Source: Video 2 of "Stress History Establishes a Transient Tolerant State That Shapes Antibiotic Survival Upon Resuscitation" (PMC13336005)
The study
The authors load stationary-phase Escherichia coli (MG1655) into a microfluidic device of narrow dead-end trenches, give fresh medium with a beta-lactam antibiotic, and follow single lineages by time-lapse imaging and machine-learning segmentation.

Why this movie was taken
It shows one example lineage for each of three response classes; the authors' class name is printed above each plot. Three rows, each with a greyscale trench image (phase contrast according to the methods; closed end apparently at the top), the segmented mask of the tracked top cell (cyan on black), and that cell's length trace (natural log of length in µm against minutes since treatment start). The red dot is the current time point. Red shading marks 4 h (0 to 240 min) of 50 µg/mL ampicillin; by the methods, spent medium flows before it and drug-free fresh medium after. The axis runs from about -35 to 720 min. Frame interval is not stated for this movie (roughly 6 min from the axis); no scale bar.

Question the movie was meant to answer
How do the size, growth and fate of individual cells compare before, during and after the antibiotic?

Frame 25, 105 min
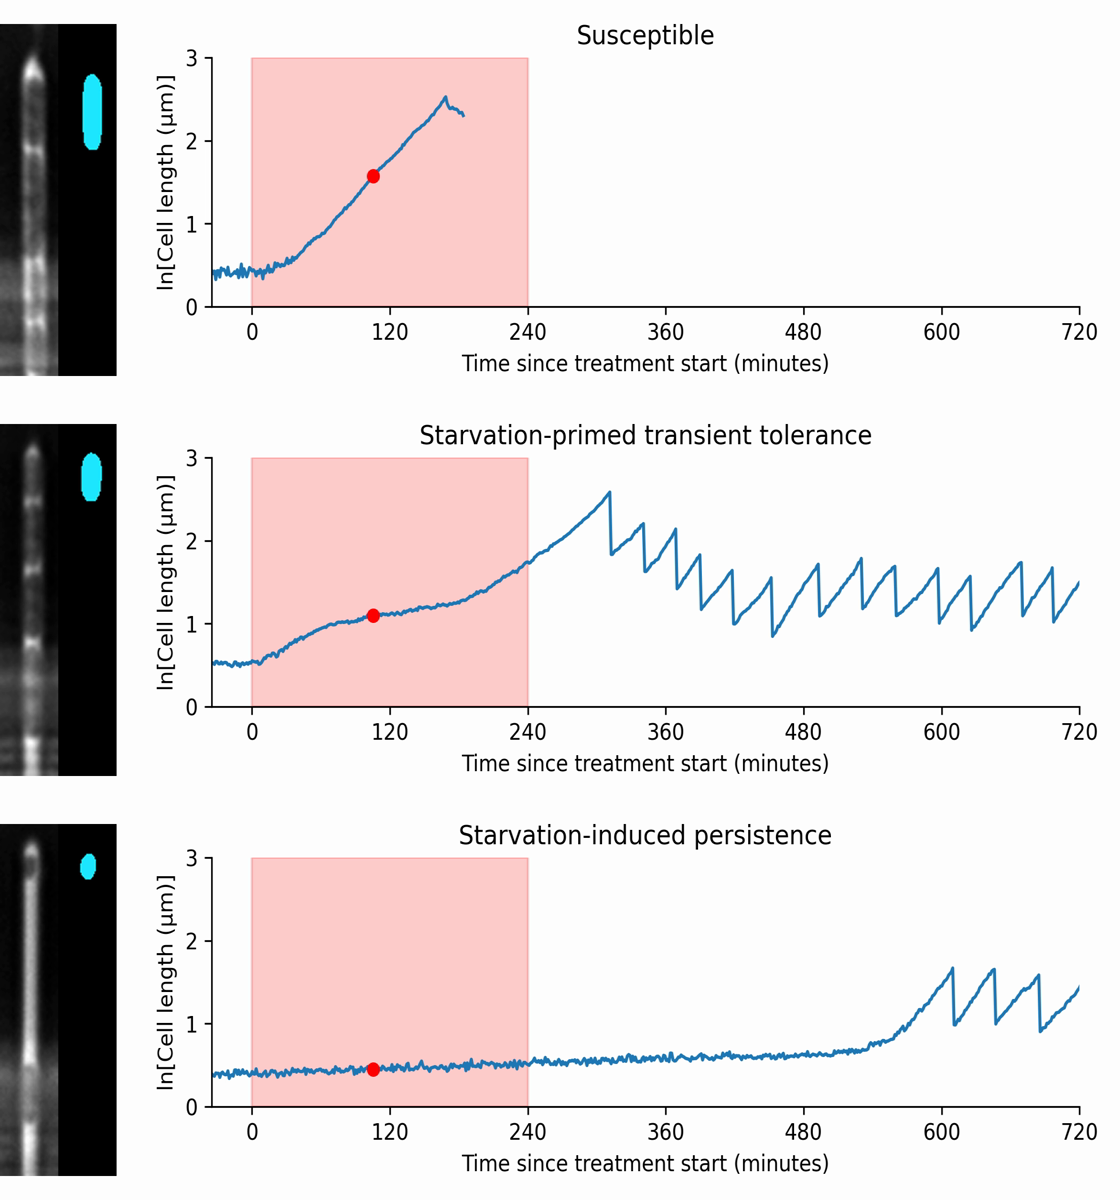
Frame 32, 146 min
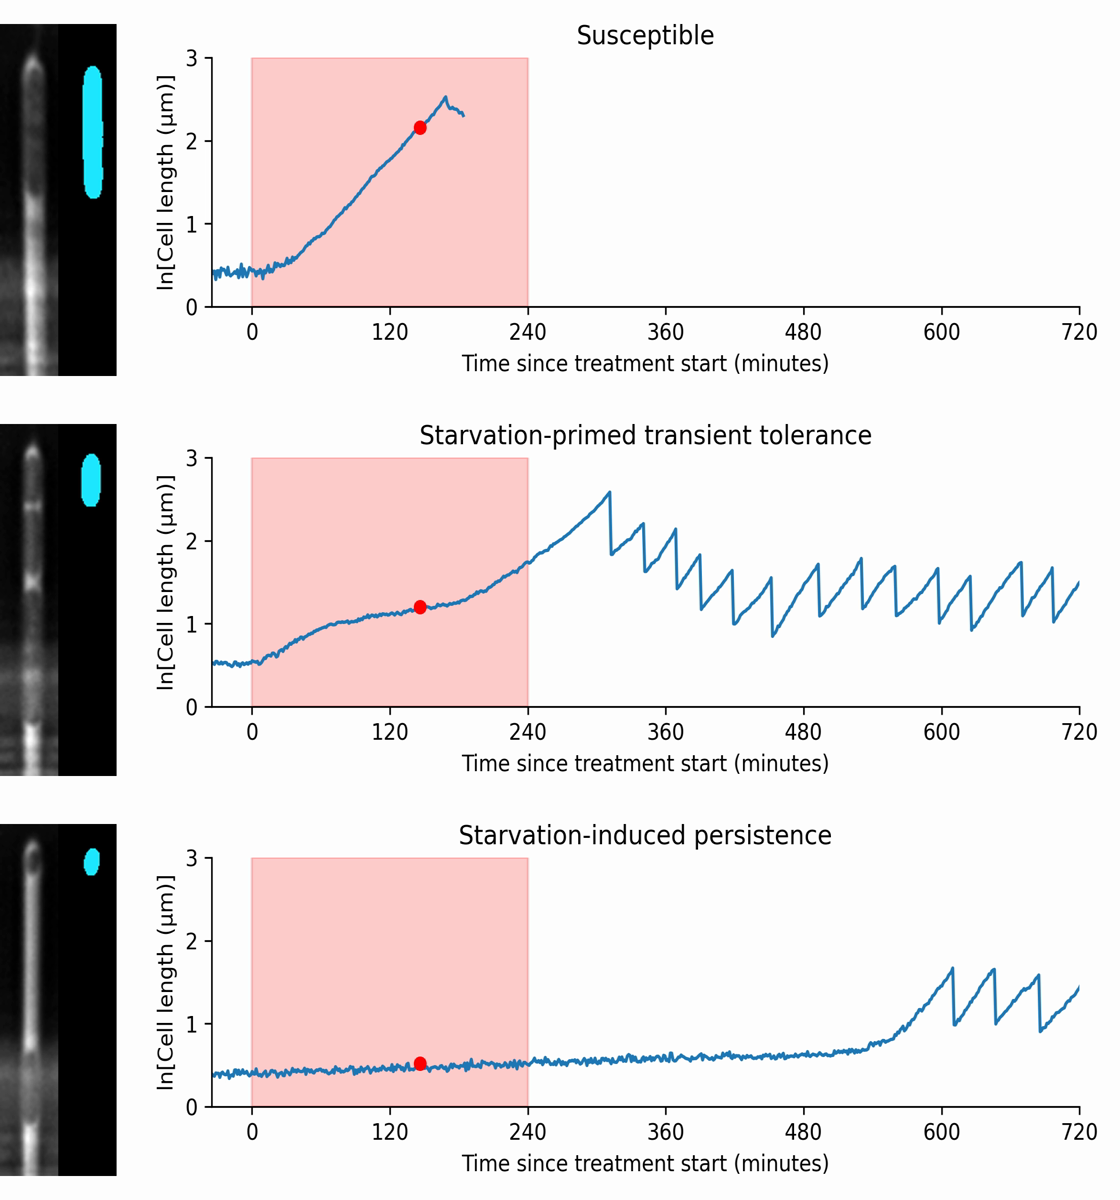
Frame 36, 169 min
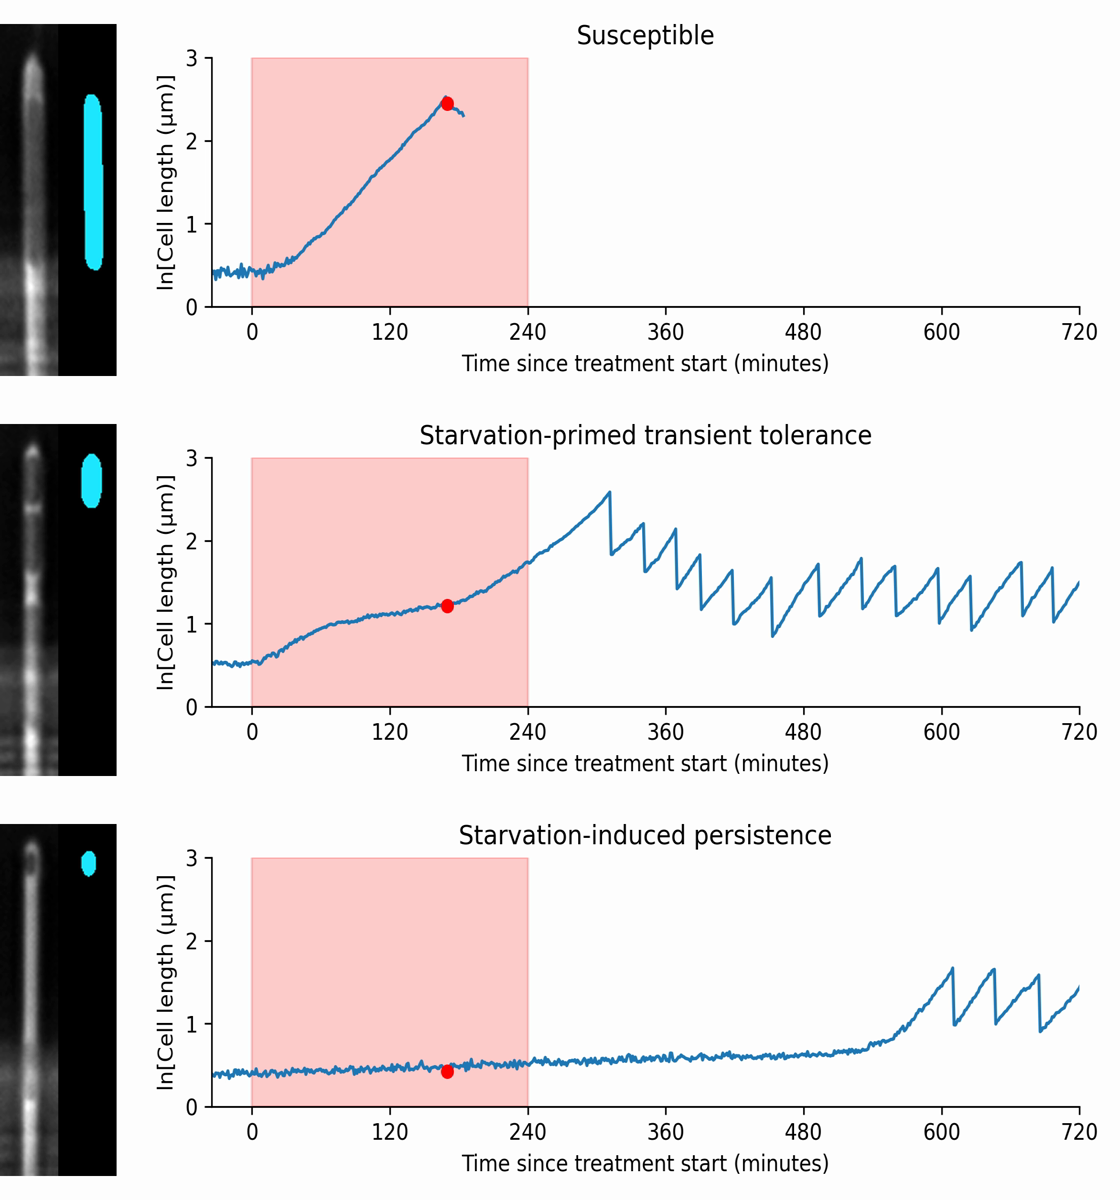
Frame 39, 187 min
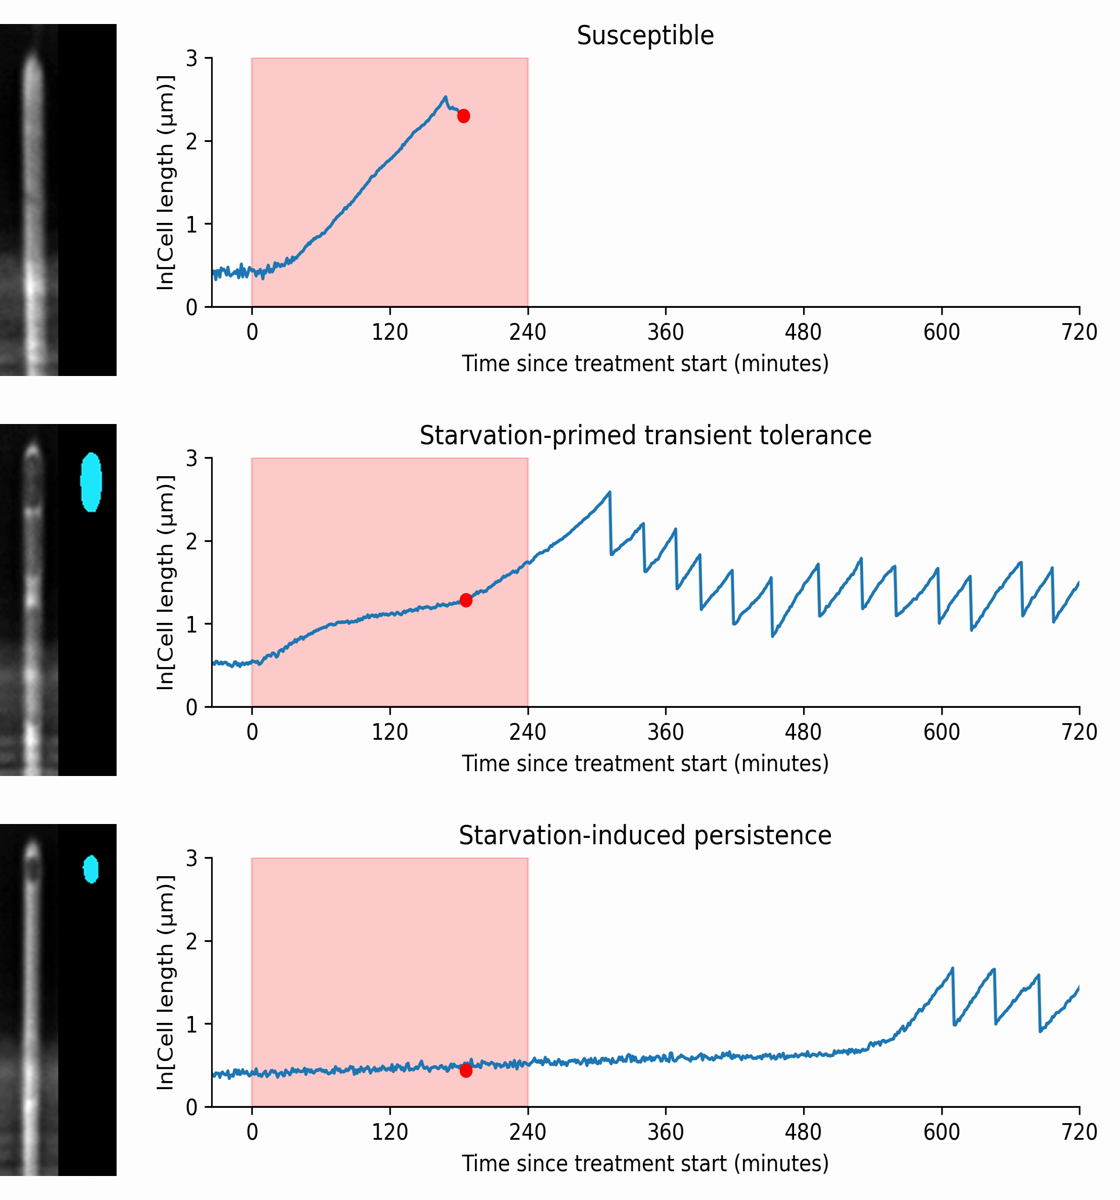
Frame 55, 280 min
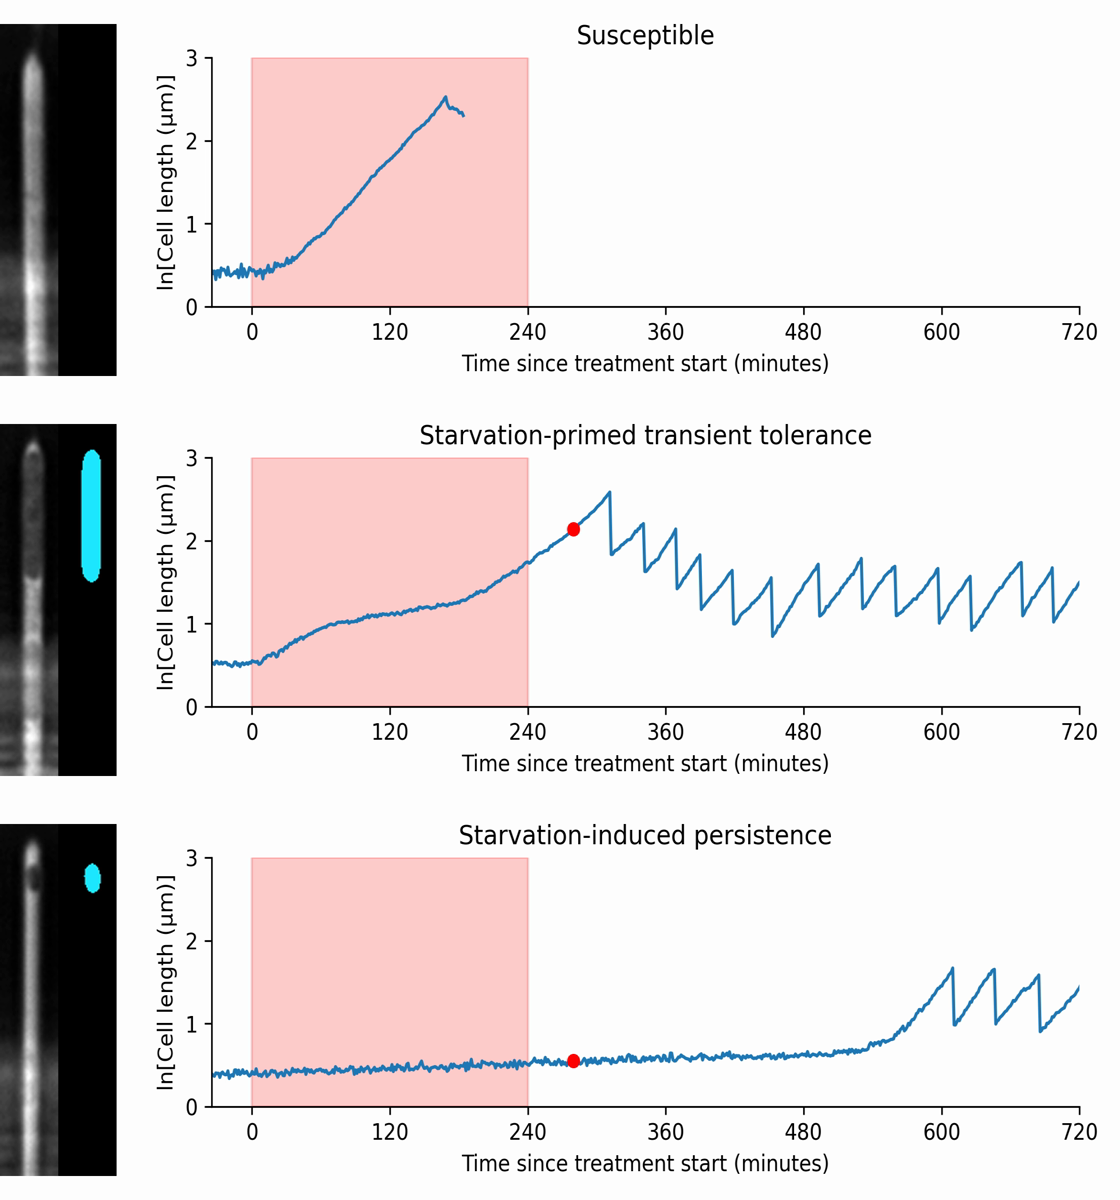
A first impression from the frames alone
The tolerant cell's release from its brake coincides with the lysis of its touching neighbour. Frames: the neighbour pales abruptly between about 181 and 187 min, and the tolerant trace steepens from about 180 to 190 min, then extends into the vacated space. The earlier notes report both events but do not link them. Inference: lysis could free space, open a diffusion path, or release nutrients, wall fragments or drug-binding and drug-degrading proteins (MG1655 carries a weakly expressed chromosomal ampC). Against it, the persister did not speed up when its companion paled at 152 to 158 min, and the third cell's paling at 158 to 164 min had no clear effect here. One coincidence may be chance.

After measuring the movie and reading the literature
Tolerant cell's regrowth coincides with a neighbour's paling
In one bacterium that survives ampicillin, growth speeds up around the time its already shrunken neighbour turns pale, but this is one match in one cell, the order is unresolved, and such cells also recover when no drug is given.

The tests that could show cause cannot be run here: many tolerant cells aligned to their neighbours' deaths, tolerant cells without neighbours, and the neighbour at full frame rate. What follows concerns one cell.

The first reader saw a slowed, ampicillin-surviving cell speed up as the cell against its outer pole went pale. Both events are real. A two-line fit breaks at 183.5 min (95% 181-186), with growth rising about 3.5-fold, and the boundary between the cells moves in the raw image too. The neighbour brightens by 20 grey levels between 180 and 186 min. The order is unresolved. A gradual ramp starting at 168 min fits slightly better than a sudden break, and the neighbour was already paling slowly.

The idea that the burst released the cell is not supported. The neighbour had failed earlier: it lengthened until 128 min, then lost about a fifth of its length and left a gap below it. I read this as loss of turgor. The paling at 183 min is the second of three steps; the other two had no clear lasting effect on growth. Freed space is out as the trigger, since it opened about 50 min before.

The source paper supplies the stronger argument. Starved cells slow and resume without antibiotic (Fig. S5), so a neighbour killed by drug is not needed. Treated tolerant cells resume over hundreds of minutes, mostly around or after drug removal (Fig. 4c, 382 survivors, both classes), and the authors call regrowth independent of that removal. My inference is that selection narrows the window: cells resuming early in drug would die, so survivors resume late, when neighbours are finishing their lysis.

Some evidence goes the other way. A chance match is 15-25% for any of the three steps within 3-5 min over 120-240 min, but only 5-8% for the main paling alone. The acceleration at 183 min is among the strongest in the trace. The persister also grew slightly faster after its distant companion vanished, though ten-fold less and briefly. The susceptible cell showed nothing. Figure 2f shows another survivor whose neighbours vanish before it lengthens, but near drug removal and too coarsely to time.

A local cue therefore remains possible in this cell. Muropeptides hasten growth resumption of stationary E. coli, and evaporative flow would carry debris inward. Equally, the growing cell may have ruptured a weakened husk. I found no paper linking a touching neighbour's lysis to release from tolerance, but one coincidence does not establish it. Aligning the authors' survivors to their nearest neighbour's failure would settle it.

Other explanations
1. Burst contents (nutrient, wall fragments, drug-binding or drug-degrading proteins) end the slowdown: ~9%, untested. For: timing (5-8% by chance for the main paling); contact; muropeptides hasten E. coli growth resumption; evaporative flow runs towards the closed end. The persister also rose slightly after its distant companion was lost at ~155 min: 0.55+-0.12 (95-155 min) to 0.92+-0.10 x10^-3 /min (155-215 min), and its strongest acceleration falls at 161-175 min. This is ten-fold smaller than the tolerant cell's change and falls back to 0.36+-0.11 over 175-235 min, so I read it as noise, but it goes against a clean 'no response'. Against: n=1; release also occurs untreated; two other steps did nothing clear; rich fresh medium was flowing.
2. Reverse cause, the accelerating cell ruptures a weakened husk: ~7%, untested. For: ramp start at 168 min; boundary moved 3.7 px between 158 and 180 min, before the abrupt paling; the husk is squeezed later. Against: the push was small.
3. Freed space as trigger: ~1%. A gap existed below the neighbour from ~131 min.
4. Opened diffusion path: ~2%. Fluorescein in trenches follows the lane (Fig. S9 caption), and the medium carries drug.
5. Optical or mask artefact: ~1%.

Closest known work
Nearest: PMC13336005 (source, opened): same release, plotted, and slowdown with resumption without drug. Left over: only the timing match with a neighbour's paling, n=1.
PMC6888817 (opened): muropeptides stimulate growth resumption of stationary E. coli. Same: a wall-fragment cue. Differs: flow-cytometry and culture assays on lagging cells, no touching neighbour, no lysis under ampicillin.
PMC12074638 (passages): over a million E. coli followed through antibiotics, including growing persisters; the passages found do not link regrowth to a neighbour's lysis.
PMC7438516 (passages): dead cells release AcrA and raise survival in swarms; a different output.
PMC8372035 (passages): single-cell beta-lactam lysis; loss of turgor and volume.
PMC8902688 (abstract only): lysate suppressed final density of E. coli in rich medium.
PMC11726461, PMC4348357 (abstracts only): kin lysis as danger signal in other species.

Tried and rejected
Rejected: mask widening as the cause of the steeper trace; frame brightness; freed space; a frame-wide event at 186 min (the susceptible row also changed at that frame when its remnant cleared, the persister row did not; whether rows share a field of view is unknown). The susceptible row is pixel-identical from frame 41, so it is no later control. Neighbour lower-edge tracking jumped to a second bright band at frames 35-39; those lengths were not used. A second speed-up is fitted at ~259 min, after drug removal. My earlier 'one third by chance' was too generous as a single figure: 5-33% depending on which steps and tolerance are counted. My earlier claim that the persister showed no change is narrowed. Six literature searches for neighbour lysis and growth release and one on persister resuscitation gave no direct match.

